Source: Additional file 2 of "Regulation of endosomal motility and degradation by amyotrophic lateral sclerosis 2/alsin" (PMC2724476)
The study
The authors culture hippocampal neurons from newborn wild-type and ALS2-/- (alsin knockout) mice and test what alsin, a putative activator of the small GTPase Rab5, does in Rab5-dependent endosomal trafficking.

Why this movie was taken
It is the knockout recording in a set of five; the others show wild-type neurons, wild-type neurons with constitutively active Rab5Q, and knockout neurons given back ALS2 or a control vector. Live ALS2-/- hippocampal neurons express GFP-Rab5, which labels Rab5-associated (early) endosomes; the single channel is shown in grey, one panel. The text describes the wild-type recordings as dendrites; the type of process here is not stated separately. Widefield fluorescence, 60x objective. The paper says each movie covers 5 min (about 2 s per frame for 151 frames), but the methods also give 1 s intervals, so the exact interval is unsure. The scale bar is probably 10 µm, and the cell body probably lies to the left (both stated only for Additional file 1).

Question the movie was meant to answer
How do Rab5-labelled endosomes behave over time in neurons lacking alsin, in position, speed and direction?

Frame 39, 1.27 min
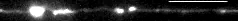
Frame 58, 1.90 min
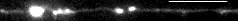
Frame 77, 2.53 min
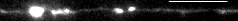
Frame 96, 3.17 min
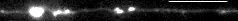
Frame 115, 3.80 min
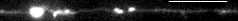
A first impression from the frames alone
End body moves between two positions and returns instead of starting a run. The body moves from its off-axis position toward the strong accumulation by about 0.3 µm between roughly 2.1 and 2.4 min, holds there, then is off-axis again by about 2.6 min. The return is quicker than the approach. Slow outward displacement with a quicker return resembles pull and recoil on an elastic attachment, and could mean motors remain engaged but cannot break a tether. Rotation of a lobed endosome fits too. The motor and tether interpretation is inference.

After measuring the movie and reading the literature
A stuck endosome's end slips out and back
Once in one recording of a neuron lacking alsin, one end of an otherwise stationary endosome cluster crept about half a micrometre towards its bright neighbour over roughly 20-25 seconds, then went back within about 4 seconds to where it had been, at the foot of a faint side protrusion.

What cannot be decided comes first: there is one event of one body, without motor, actin or microtubule perturbation, sampled too slowly to resolve its return. The movement is shown; its cause is untested.

The event itself is real. From frames 62-66 to frame 76 the end body of the elongated cluster moves from its off-axis place towards the strong accumulation, and by frames 78-79 it is back. The raw cluster edge shifts 2.0 px (0.36 µm) with 0.16 px noise. A fit allowing for saturation gives 2.76 px (0.48 µm) along a straight line. Neighbouring structures do not jump with it, and the peak lies 11.6 SD outside the body's own wander.

Two details of the first reading need correcting. There are not two fixed positions: the body was nearly on-axis early on, moved off-axis from about frame 30, and afterwards settled further off-axis, partly by shared drift. The 'hold' is mostly continued creep, because a ramp fits better than steps. The quicker return holds, at least 0.12 against 0.02 µm/s if frames are 2 s apart.

A faint spur becomes visible below the body at about frame 43 and stays while the body is away. The off-axis position is at its foot, probably a filopodium or thin branch (inference). Lysosomes stalling at spine-base actin patches offer a precedent.

Does the asymmetry show an elastic tether? It cannot. Frame 77, halfway back, is fitted slightly better as a jump caught in mid-exposure than as a body in transit, which favours recoil a little; but true in-transit frames pass the same test nearly as well, so it barely discriminates. Against the tether, the approach shows no visible slowing, and among 33 similar shifts in the wild-type and rescue movies 11 are slow-out/quick-back and 9 the reverse. Proven tethered axonal endosomes gave repeated jumps at 150 fps. Rigid rotation is disfavoured because the lobe moves 1.6-1.8 px further from its neighbour; tilt remains possible.

The other knockout movie and the Rab5Q movie contain none, so this is no knockout signature.

The source paper reports mean speeds and calls most large knockout endosomes stationary; Figure 3B is too coarse for this event. Endosomes that pause, lengthen and reverse are known, and neuronal Rab5 displacements start at 0.1 µm. I read this as one short, aborted displacement of a lobe on a stalled endosome cluster: genuine, unreported, minor and mechanistically undetermined.

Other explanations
1. Pull against an elastic tether with recoil when motors let go (first reader's reading): about 25%. For: slow out, quick back, same line, return near the start; frame 77 is fitted to the noise floor by a blend of the before and after images (rms 10.9; floor 9.8-11.5) and less well by mid-path images from the approach (12.7-12.8). But that test barely discriminates: true mid-path frames 68-70 are fitted by a blend nearly as well (11.3-11.7) as by their neighbours (10.3-11.7), and the end point after the event lies lower than before, which also handicaps the approach templates. Against: no visible slowing to a stall; a return of at least 0.12 µm/s does not need recoil; n=1; asymmetry runs both ways elsewhere (11 vs 9 of 33).
2. Rotation of a rigid lobed endosome: about 7%. Against: straight path and 1.6-1.8 px lengthening. Out-of-plane tilt not excluded.
3. Movement of the process or spur carrying the body: about 6%. For: spur appears near the time the body shifts off-axis. Against: spur does not change at frames 76-78 and other structures stay still.
4. Drift, focus, splice or display clipping: about 2%. Still neighbours, no duplicates, unsaturated contours give the same shift.
5. Pure confined wander: disfavoured (11.6 SD), although that null was fitted to the quiet part of the same track.

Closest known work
Nearest: PMC4674899 (passages opened): retrograde axonal endosomes on a laser-induced elastic tether stall gradually and jump back 0.2-1.4 µm, at 150 fps. Same: amplitude and slow-out/fast-back sign. Differs: induced tether, many jumps, recoil resolved.
PMC4071412 (review, passages opened): early endosomes in Dictyostelium and HeLa pause, elongate as if under opposing forces, then reverse (citing Soppina 2009, not opened). Same: lengthening then reversal. Differs: not neurons.
PMC6669925 (passages opened): dendritic lysosomes stall at actin patches, some at spine bases, with myosin Va as tether. Same: organelle held by a protrusion base. Differs: lysosomes, no out-and-back lobe.
PMC6385319 (passages opened): neuronal Rab5 endosomes range from stationary to processive, displacements from 0.1 µm; notes earlier reports of only oscillatory Rab5 movement. Covers the ordinary reading.
PMC10662051 (abstract only): opposing motors alone give runs, pauses, reversals.
Left as new: only this single instance, in an alsin-null neuron, beside a spur.

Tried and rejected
A windowed-centroid tracker missed the known event, so all its results are discarded; the edge tracker finds it. Steps on approach rejected in favour of a ramp. Rigid rotation disfavoured by distance. Blend-versus-transit test of frame 77: inconclusive, leaning slightly to a jump. My first hand count of asymmetric events (10 vs 9) was recounted by script as 11 vs 9 of 33. Wild-type S1 event at x 52.8 (frames 65-79): a bright body changing shape at a side-branch base, overlapping a background rise near frames 75-78, so its timing is unreliable. S4 event at x 117.8: a two-lobed body shifting and merging, not a clean recoil.

